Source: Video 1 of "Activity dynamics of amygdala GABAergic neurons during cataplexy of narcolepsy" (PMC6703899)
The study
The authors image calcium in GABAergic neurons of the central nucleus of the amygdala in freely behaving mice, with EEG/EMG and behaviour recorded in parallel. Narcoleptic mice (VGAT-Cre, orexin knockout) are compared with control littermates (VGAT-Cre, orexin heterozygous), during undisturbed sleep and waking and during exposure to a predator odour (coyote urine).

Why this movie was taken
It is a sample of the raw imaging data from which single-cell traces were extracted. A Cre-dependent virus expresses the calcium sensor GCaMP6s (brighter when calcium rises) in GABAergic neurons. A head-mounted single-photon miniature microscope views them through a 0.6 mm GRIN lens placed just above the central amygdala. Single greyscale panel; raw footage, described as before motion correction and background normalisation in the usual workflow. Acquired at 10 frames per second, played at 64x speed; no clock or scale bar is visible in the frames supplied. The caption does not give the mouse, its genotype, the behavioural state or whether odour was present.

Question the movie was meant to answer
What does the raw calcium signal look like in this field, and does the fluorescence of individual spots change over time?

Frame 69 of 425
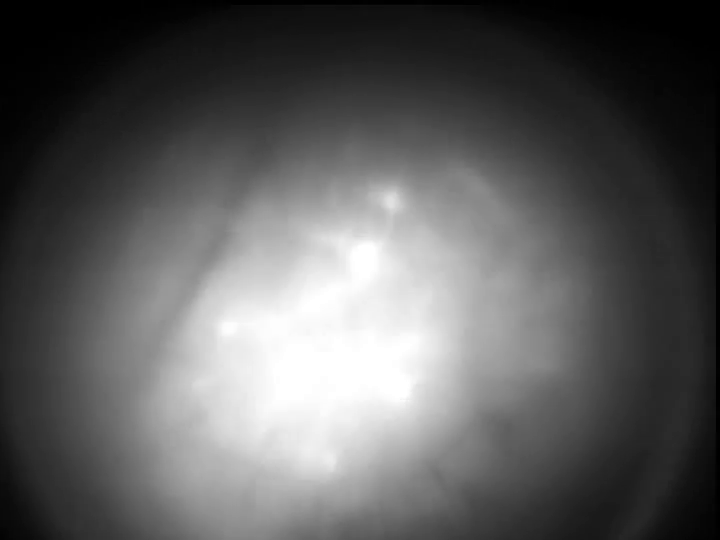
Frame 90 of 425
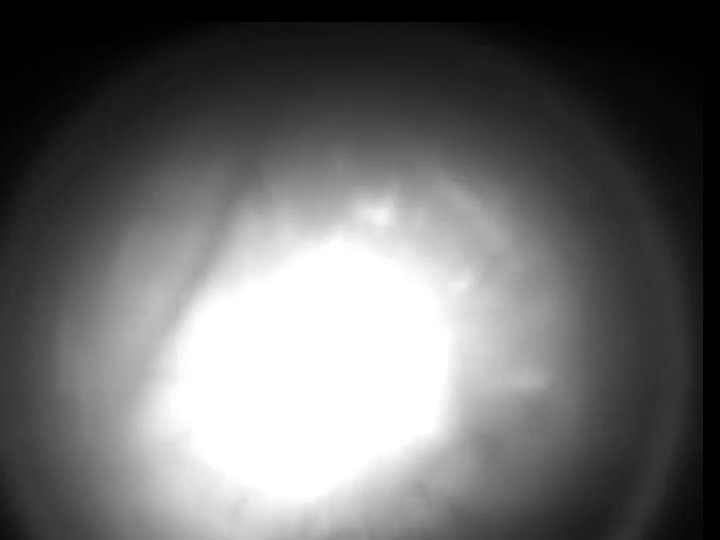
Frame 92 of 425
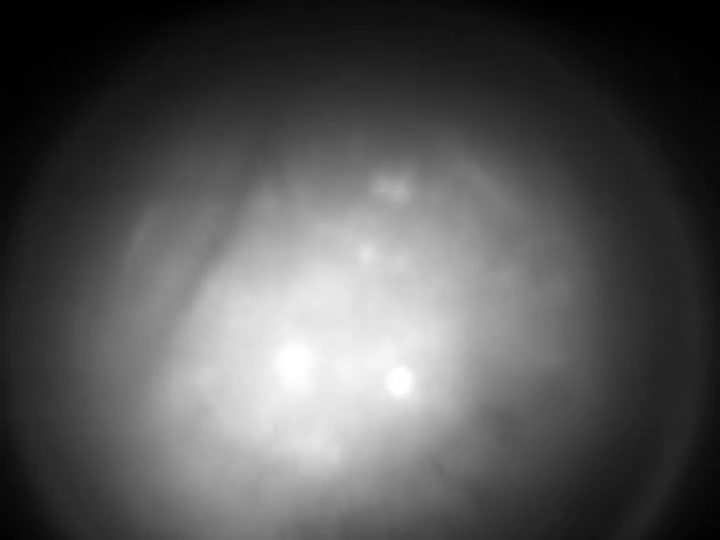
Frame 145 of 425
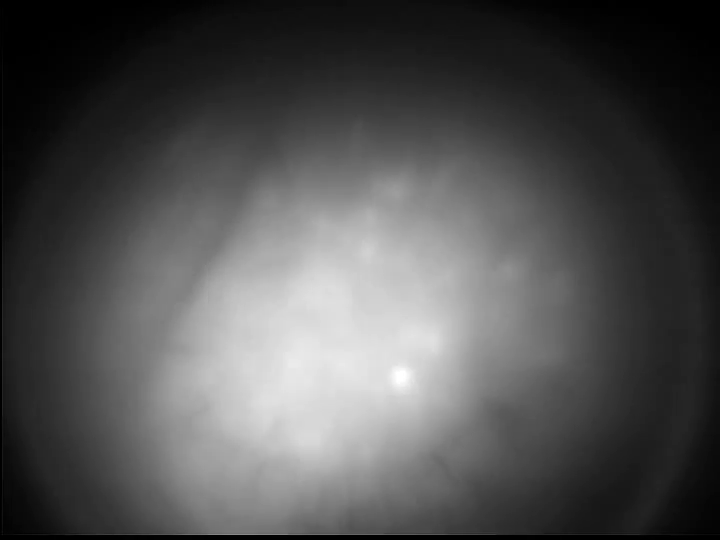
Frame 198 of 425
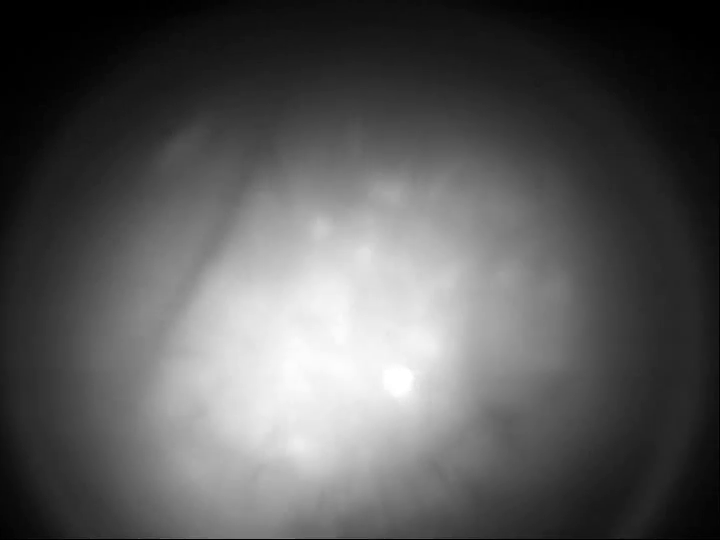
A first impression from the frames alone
The same set of neurons becomes co-active in three separate episodes. Seen: the upper neuron and the cluster above it are bright together at frames 69 to 73 and again at 206, with the same arc-shaped patch at the far upper margin. My notes record the same core at 285 to 292. The vessel soma is strong at 69 and only faint at 206. The 205 to 218 return has no saturating glow, so scattered light does not create the set. Known: central amygdala neurons are mostly GABAergic and inhibit each other, so repeated co-activation suggests shared excitation or disinhibition. Inference: this could be a state-linked or subtype-linked ensemble. A cataplexy, REM or arousal link is possible, but behaviour is not given.

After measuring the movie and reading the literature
The same amygdala spots light up together repeatedly
In one mouse, five glowing spots in the amygdala brightened together in three separate episodes while most other measured spots stayed quiet, which is real but is a kind of synchrony the paper already measures.

What cannot be tested comes first. This movie has no EEG, EMG, behaviour, genotype or state label, and about two seconds separate frames if it plays at 30 per second (assumed). So no cause, order of onset, or link to cataplexy, REM sleep, arousal or cell subtype can be shown.

The observation itself holds. After re-aligning the movie and dividing each spot by its surroundings, the upper neuron, the cluster above it and the arc-shaped patch brighten in 3 of 3 named episodes, near frames 69, 205 and 285. The soma beside the vessel and the lower-edge spot join in 3 of 3, weakly at 206-207; the soma's first value is partly saturated. Under a strict threshold all five coincide in only 2 of 4 runs of the trio. The fourth run, near 347, lacks the soma and lower-edge spot. Of 14 other spots, 11 stay quiet in both the 205 and 285 episodes; one neighbour joins and two rise modestly at 285, so the set has no sharp edge.

Chance is unlikely: 10 of 10 pairs exceed shifted traces, although the set was chosen by eye, which flatters the p values. Scattered light is not the cause: correlations survive regression on whole-field brightness, and the 205 episode has almost no saturated area. The other two carry strong glow, so amplitudes there are unreliable.

Movement is the more serious rival. The image jumps in all three episodes, but black borders show that most of the jump came from an earlier motion correction. Spots decay at different rates and sometimes act alone, which argues against a focus shift without excluding it. A process joins the upper neuron and the cluster, so they may be partly one cell.

A second pair of spots also fires together, mostly at other times, but overlaps the first group near 347. Rough tests of Videos 3 and 4 show more synchrony than shifted traces, with a mean correlation of only 0.07.

The paper already measures this kind of synchrony: correlations in every state, maps of correlated pairs, and heat maps with many cells rising together in control and narcoleptic mice. It does not plot the return of one fixed set. I found no paper that does so for the central amygdala, in six queries. Figs 1 and 6 were not opened. This is a genuine but ordinary instance of a known phenomenon.

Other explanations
1. Scattered light or neuropil glow as the whole cause: about 5%. Against: annulus division, the near-glow-free 205 episode, unchanged partial correlations. For: glow accompanies 2 of 3 episodes.
2. Brain movement or focus shift: about 15%. For: displacement coincides with all three episodes (-19.4 px at 71, -6.5 at 205, -8.5 at 287). Against: matching black borders (16, 4 and 5 rows) show most of it was introduced by an earlier motion correction, so the file appears already motion-corrected; decays differ and members act alone. Axial motion was not tested.
3. U and C partly one cell: about 15%, compatible with the main reading. For: a thin process joins them at 285-288, r 0.66. Against: solo events. It would reduce the count of cells. A is an elongated streak and may be a process or distorted soma, so I count spots, not neurons.
4. Chance overlap: below 1%.
5. Selection: the set was chosen by eye from this movie, so the p values overstate the evidence. Partial answer: C-A stays 0.49 outside the episodes.

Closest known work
Nearest, opened: PMC6703899 (source). Same nucleus, cells, sensor and lab; reports pairwise synchrony among central amygdala GABAergic cells in every state, plus state-specific ON groups. What is left as new: only that one set of spots returns across separate episodes in one session, which the paper does not plot.
PMC7196720 (opened, passages only): same lab and method in hypothalamic MCH neurons; mostly REM-active, no cataplexy-ON cells; different nucleus.
Search abstracts only, not opened: PMC9197391 and PMC8376248 (recurring co-active ensembles in visual cortex); PMC12614800 (amygdala interneuron ensembles in fear learning); PMC8917150 (amygdala ensembles in fear memory and sleep, rat electrophysiology).

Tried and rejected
First registration script failed and first seed map was blank; both redone. Spot M excluded: saturated in 310 of 425 frames. Opposition between groups rejected: C and A correlate negatively with E, R, mid and B2 (-0.28 to -0.45), but glow and bright neighbours depress contrast. Mouse identification by map matching failed. No frozen or repeated frames.

